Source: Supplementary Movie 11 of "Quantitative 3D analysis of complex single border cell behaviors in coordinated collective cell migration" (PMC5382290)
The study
The authors film clusters of border cells migrating between nurse cells in living, isolated Drosophila egg chambers, and build software that segments and tracks every cell in 3D.

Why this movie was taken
It shows the deformation measurement for a single cell, a leading border cell in a wild-type cluster classed as "running" (cells moving in a similar direction). It is a computer reconstruction from confocal stacks (membrane PH-GFP, nuclear histone-RFP), not raw fluorescence. One cell is coloured by how far its surface moved between consecutive time points: hot colours are positive (extending into new space), cold colours negative (retracting). The pale grey surface is presumably the rest of the cluster. The colour bar's range differs between the first and last frames, and its unit is not stated. Single panel; printed time points run from 2 to 39. Stacks in the study were 1–1.5 min apart; the exact interval here is not given. No scale bar; the oocyte's direction is not labelled.

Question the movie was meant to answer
Where and when does this cell's surface extend or retract as the cluster moves?

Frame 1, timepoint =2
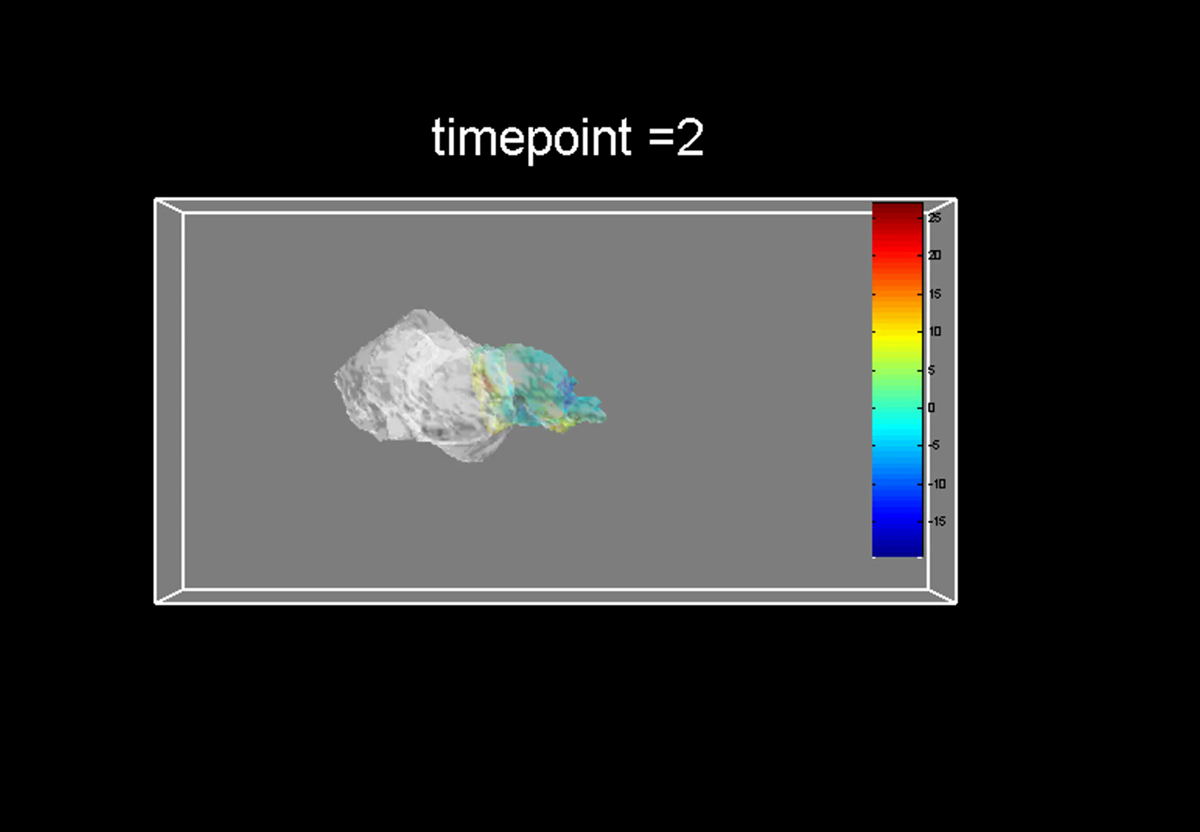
Border cells are follicle cells that leave the front of the egg chamber as a cluster, usually four to eight motile cells around two polar cells [PMC7200163], and squeeze between the giant nurse cells to reach the oocyte. In earlier work, oocyte-derived ligands acting through PVR and EGFR bias Rac-driven actin protrusion toward the leading cell, E-cadherin supplies grip on nurse cells and holds the cluster together, and myosin II drives retraction. The reconstruction tests how one leader divides its surface between extension and retraction as the cluster runs; the nurse cells that confine it are not rendered.

The leader is already polarized: its broad body abuts the rest of the cluster and a short, tapered protrusion reaches away from it, presumably toward the oocyte. Yet the protrusion is not advancing strongly, since most of it and much of the body score near zero or slightly negative. A patch beside the protrusion's base retracts most, while the cell extends at its underside near that base and along its contact with the cluster. The leader is probably remodelling its front while followers shift against its rear, though segmentation of that shared boundary could also produce the rear signal.

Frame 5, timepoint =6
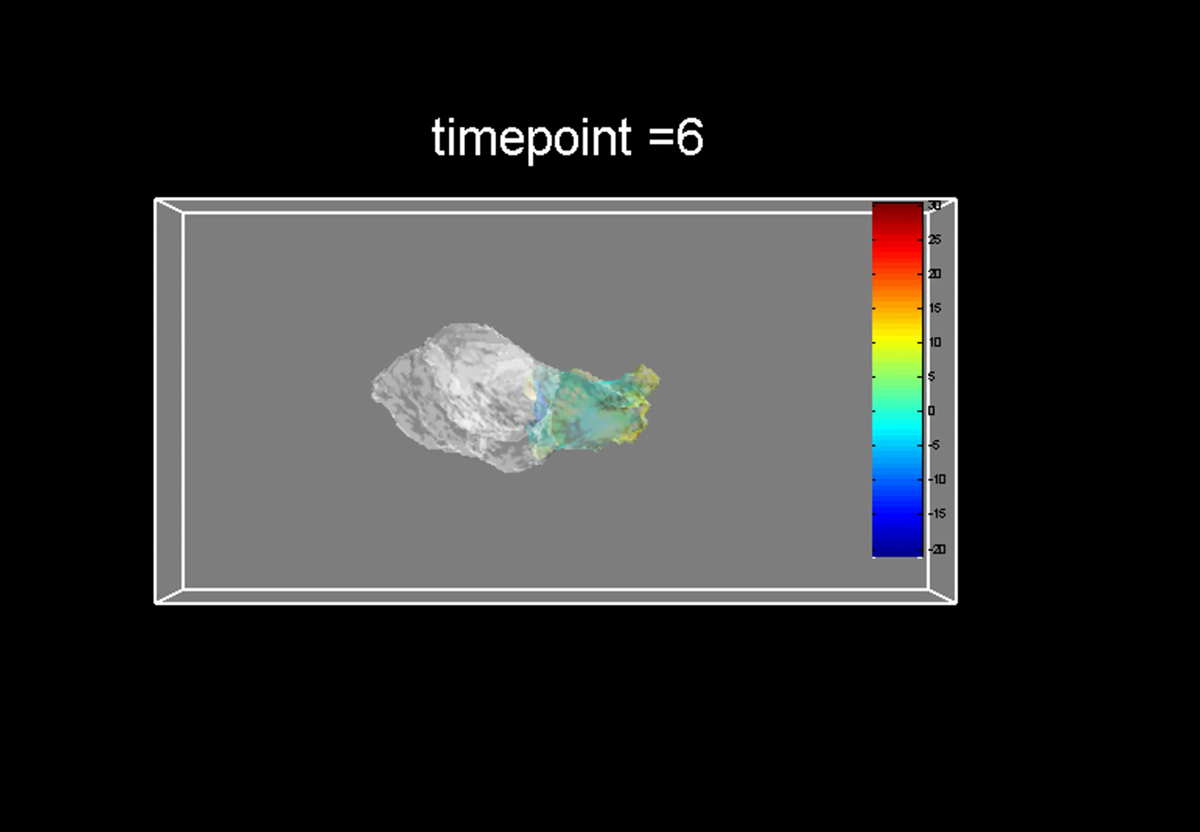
The leader switches from remodelling to real advance, extending at its front while its rear face withdraws. The patch that had been retracting beside the protrusion's base reverses by the next time point and pushes out a second protrusion. The two prongs advance together, then the cell extends strongly between them and along its underside, so the fork becomes a broad, ragged front that is still extending. Branched actin driven by Rac is the probable engine, with the prongs perhaps exploring paths between unseen nurse cells before the space between them fills.

Along the cluster contact, the earlier extension gives way to mostly retraction, so it was transient. This front-out, rear-in pattern is what a cell moving forward should show; myosin contraction or pushing by followers could each contribute. The cluster's trailing end also moves forward, though less than the front, so the group is travelling rather than merely stretching, and the protrusion does mark its direction.

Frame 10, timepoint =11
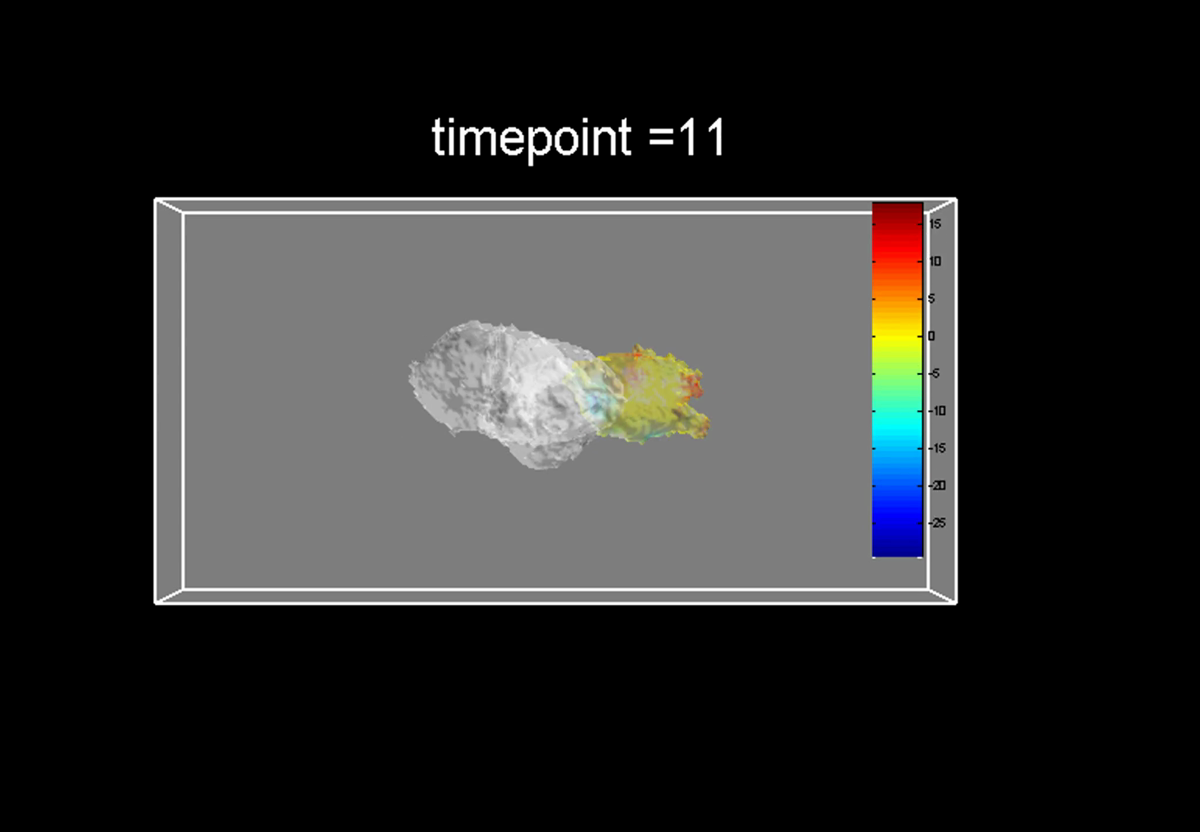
The leader advances in steps, and the cluster follows. It first swells sideways along its upper flank while its tip barely gains ground. It then extends at the tip as the body behind narrows and slightly retracts, which could reflect actomyosin squeezing or confinement by nurse cells. The front next widens and splits into two prongs, which continue extending while most of the body scores near zero. The changed overall hue at the end is only rescaling, not whole-cell expansion; extension at that point is among the weakest so far.

The rear face against the followers retracts throughout, though only a smaller patch does so by the end. Follower surface increasingly overlaps that face, so neighbours probably move into the space it gives up, keeping the group cohesive; E-cadherin is the likely link. The trailing end advances only about two-thirds as far as the front, so the cluster lengthens modestly. The renewed fork supports repeated probing, perhaps around a nurse-cell obstacle, rather than one steadily lengthening protrusion.

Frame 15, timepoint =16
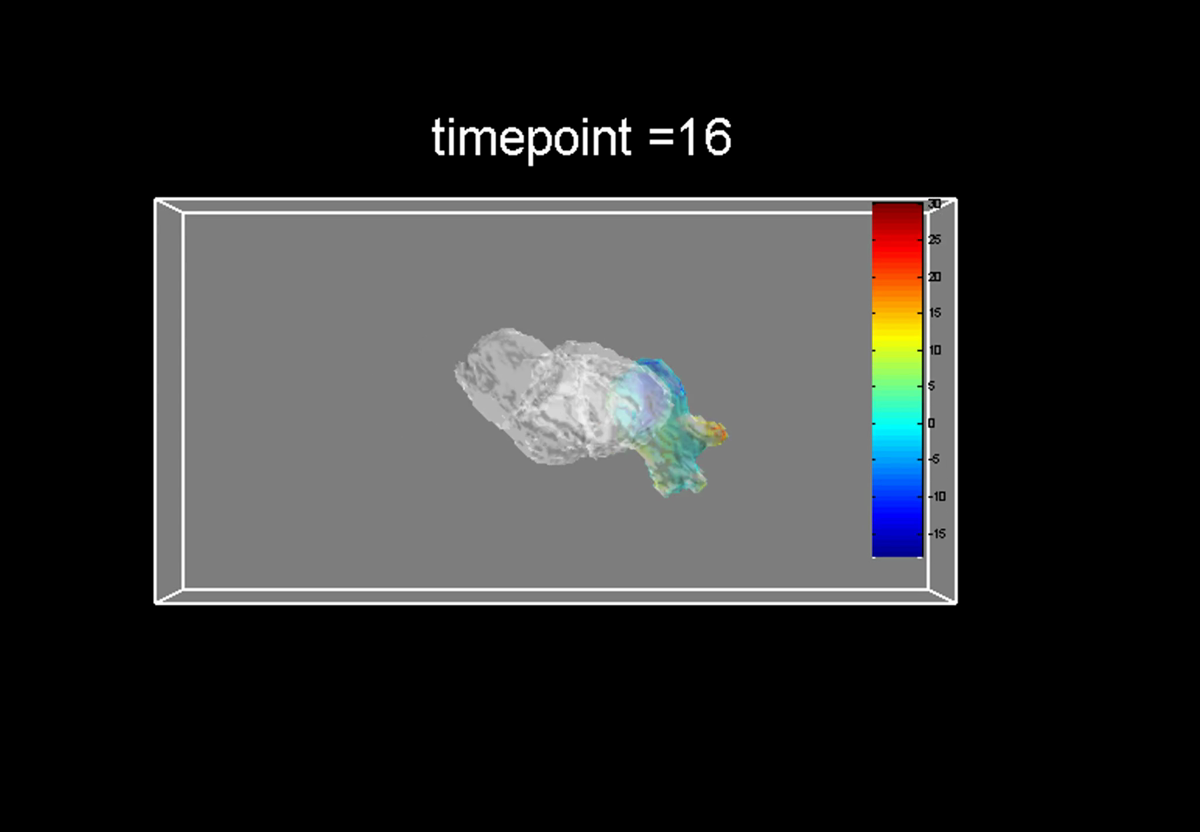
The leader turns by redistributing its protrusive activity, and the two prongs, which had advanced together, now take turns. The upper prong extends first, then scores near zero and shortens into a blunt shoulder, so the foremost edge loses ground while the lower prong lengthens and swings sideways over several time points. As the lower prong thickens, the opposite shoulder begins to retract, then withdraws strongly by the end. A slim new protrusion now extends forward between that shoulder and the lower prong, whose own advance has slowed. Rac activity probably shifts between competing fronts, with myosin contracting the losing side; a nurse-cell junction offering an easier path could also bias the turn.

The cluster keeps moving while its leader reorients: its trailing end advances steadily and more than twice as far as the front, so the group shortens and its axis tilts toward the turn. The contact face mostly retracts, apart from a brief extending patch. The rearmost cell briefly shows a side protrusion, a nub at 12 and a long finger at 13 that is gone by 14; segmentation error is possible for so short an event.

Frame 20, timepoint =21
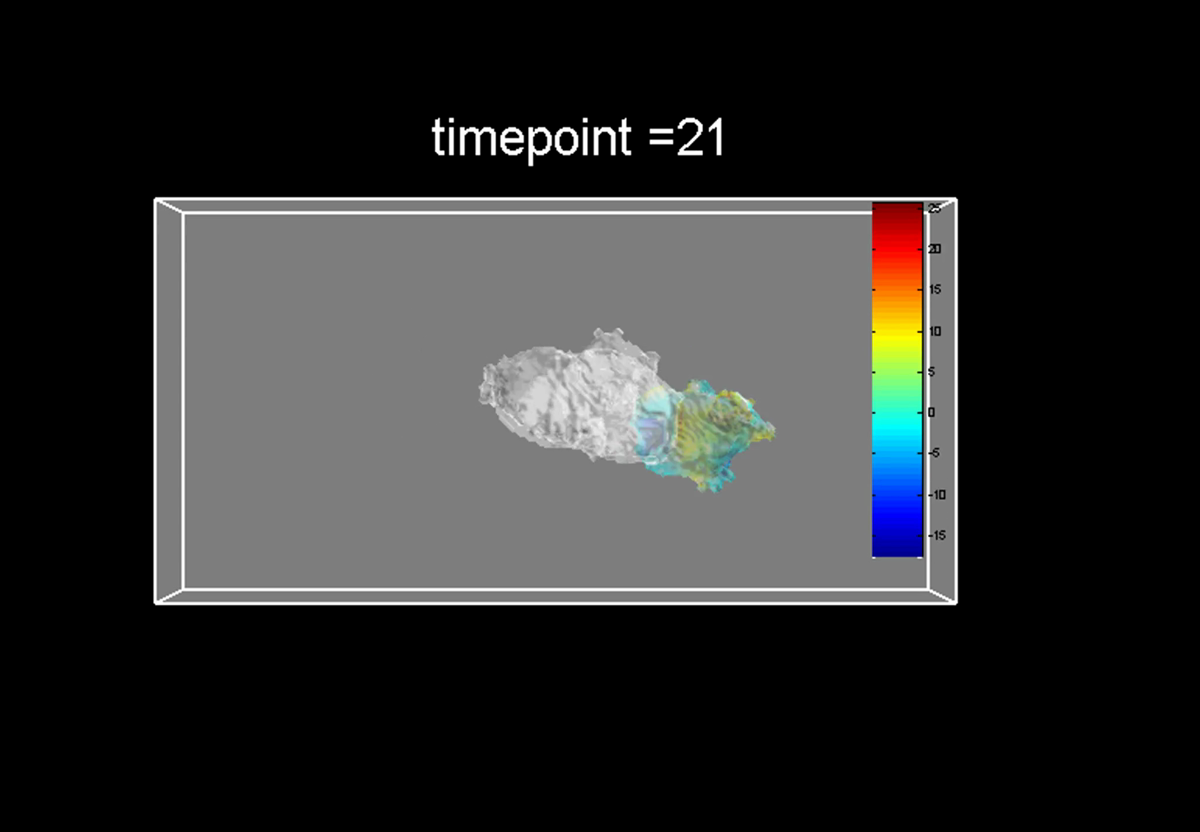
The leader settles its contest by backing the newest protrusion, so the turn toward the lower prong was not sustained. The slim forward protrusion lengthens, then thickens into a broad front, while the lower prong stalls, extends mildly and is gradually absorbed as a shoulder of the body. The opposite shoulder's retraction fades early. The broad front then splays, extending strongly at its two corners. By the end the lower corner retracts while the surface between them extends moderately, echoing the earlier fork-and-fill cycle. Rac-driven actin probably shifts along the front, with nurse cells perhaps deciding which probes persist.

The contact face extends briefly in one patch, then returns to retraction, with the body's lower rear also withdrawing; myosin may be pulling the rear in. The front gains ground first and the trailing end, initially almost still, follows later, so the cluster lengthens. A follower's side protrusion appears, vanishes and reappears, so real follower probing looks more likely, though segmentation error remains possible.

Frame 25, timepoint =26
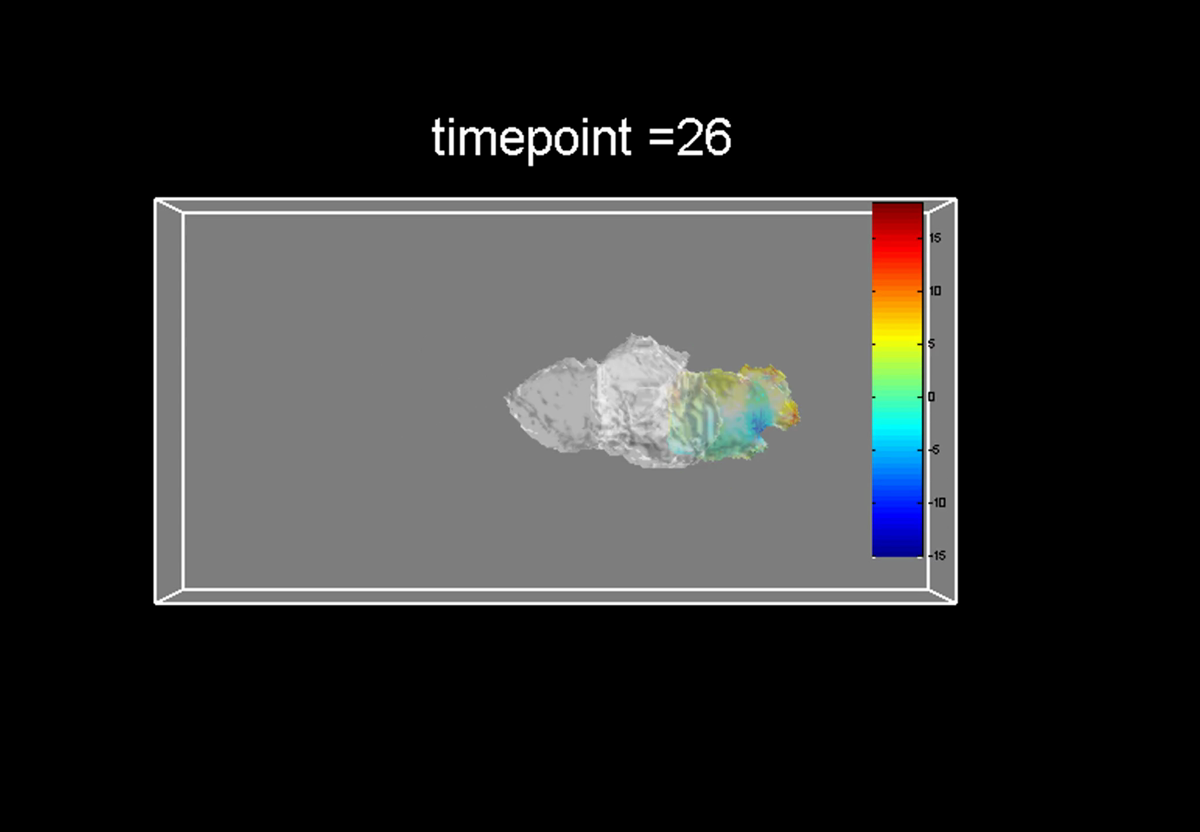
The leader drops its losing lower corner and renews its advance from the upper front. The corner rounds off by the next time point as the upper tip extends strongly; extension then spreads across the front and upper flank while the lower rear retracts. Broadening blunts the front, which gains almost no ground for several time points. By the end, two upper lobes push out, the foremost most strongly, while surface just below them retracts into a notch. Rac-driven actin probably concentrates on this upper side as myosin pulls in the losing surface, although resistance from nurse cells could explain both the stall and the notch.

The trailing end advances throughout the stall, so the cluster shortens, then regains its length when the leader surges. The leader also swings back toward the cluster's axis. Its contact face mostly retracts, then settles near zero, while followers overlap it further. A follower's side protrusion withdraws, then returns as a broad bulge, strengthening the case for follower probing or repositioning.

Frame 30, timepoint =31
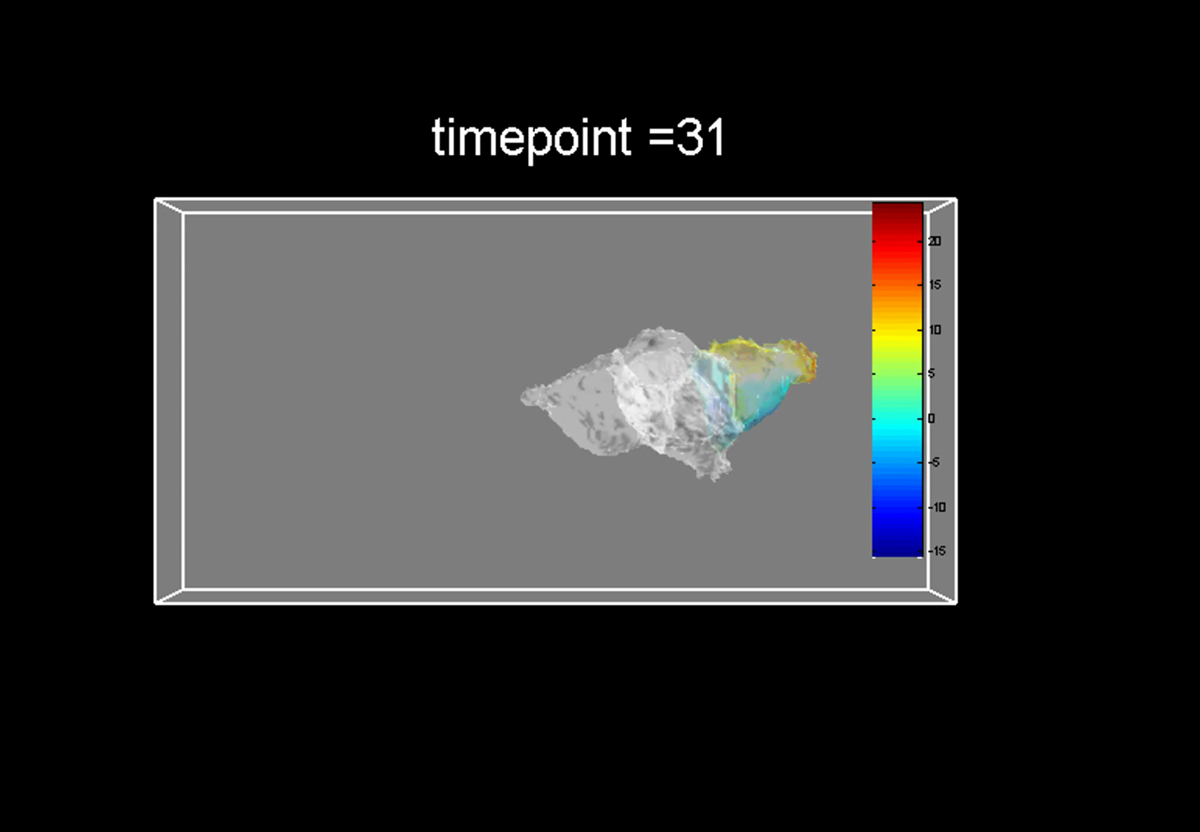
The leader stalls again while it rebuilds its front, then breaks out with one protrusion on its upper side. The upper lobe first extends strongly sideways as the foremost lobe stops. The fork then rounds into a blunt cone as strong extension moves to the upper rear shoulder, filling the gap beside a follower's bulge. Shifting of the shared segmentation boundary could add to that signal. The central tip extends briefly before extension settles at the upper corner, which by the end becomes a distinct protrusion while the lower flank turns slightly negative. Rac-driven actin has probably concentrated there, perhaps where nurse cells yield most easily.

The contact face mostly retracts, apart from a brief lower patch of extension, and followers stay against it. The rearmost cell's body keeps advancing through the stall, about twice as far as the front, so the cluster shortens. That cell also shows a long, thin backward tail at 29, shrunken by the next time point and only a short stub by 31, probably a retraction fibre or segmentation error. A lower follower extends a side protrusion over several time points, making segmentation error less likely there.

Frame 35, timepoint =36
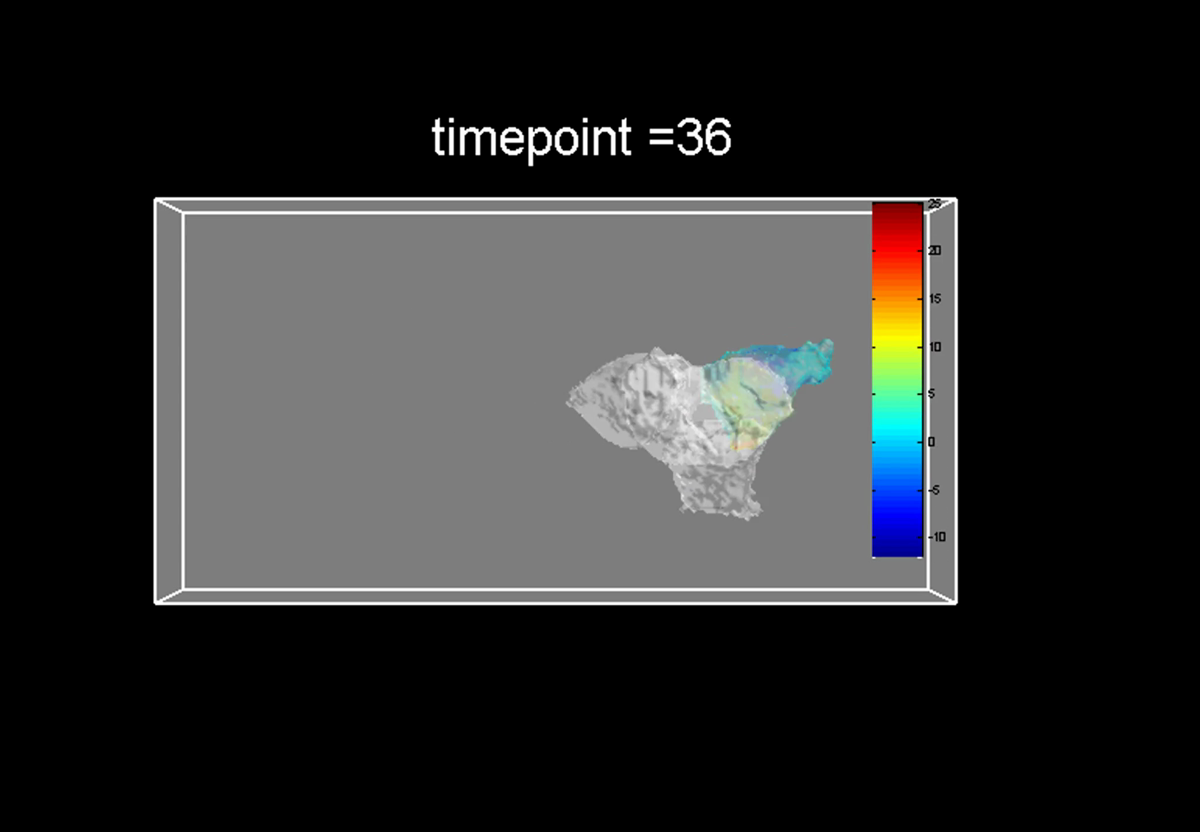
The leader gains little more visible ground while the cluster draws together behind it. Its upper-front protrusion extends at two corners while the lower flank retracts, then settles near zero. The tip still creeps forward through 33; from 34 it stops at one fixed line and is cut flat, most clearly at 35, probably because it has reached the edge of the imaged volume, so a true stall cannot be told from hidden advance. The contact face retracts strongly mid-interval (that frame's hot hue is mostly rescaled zero). After a brief extension at the lower front corner, activity shifts: the upper flank scores slightly negative and the protrusion near zero while the rear and underside extend. Actomyosin may be shifting the body downward, or followers may be deforming it.

The rearmost cell's tail persists and lengthens to 33 before withdrawing as its body advances; it was probably a detaching rear adhesion. Meanwhile a lower follower grows a large side protrusion, briefly forked, which shortens and broadens at the end. The study's cell-coloured movie of this cluster puts that follower's nucleus at the protrusion's base, so its body is on this flank too. Polarity is therefore not the leader's alone; weakened leader restraint or an open nurse-cell gap could explain it.

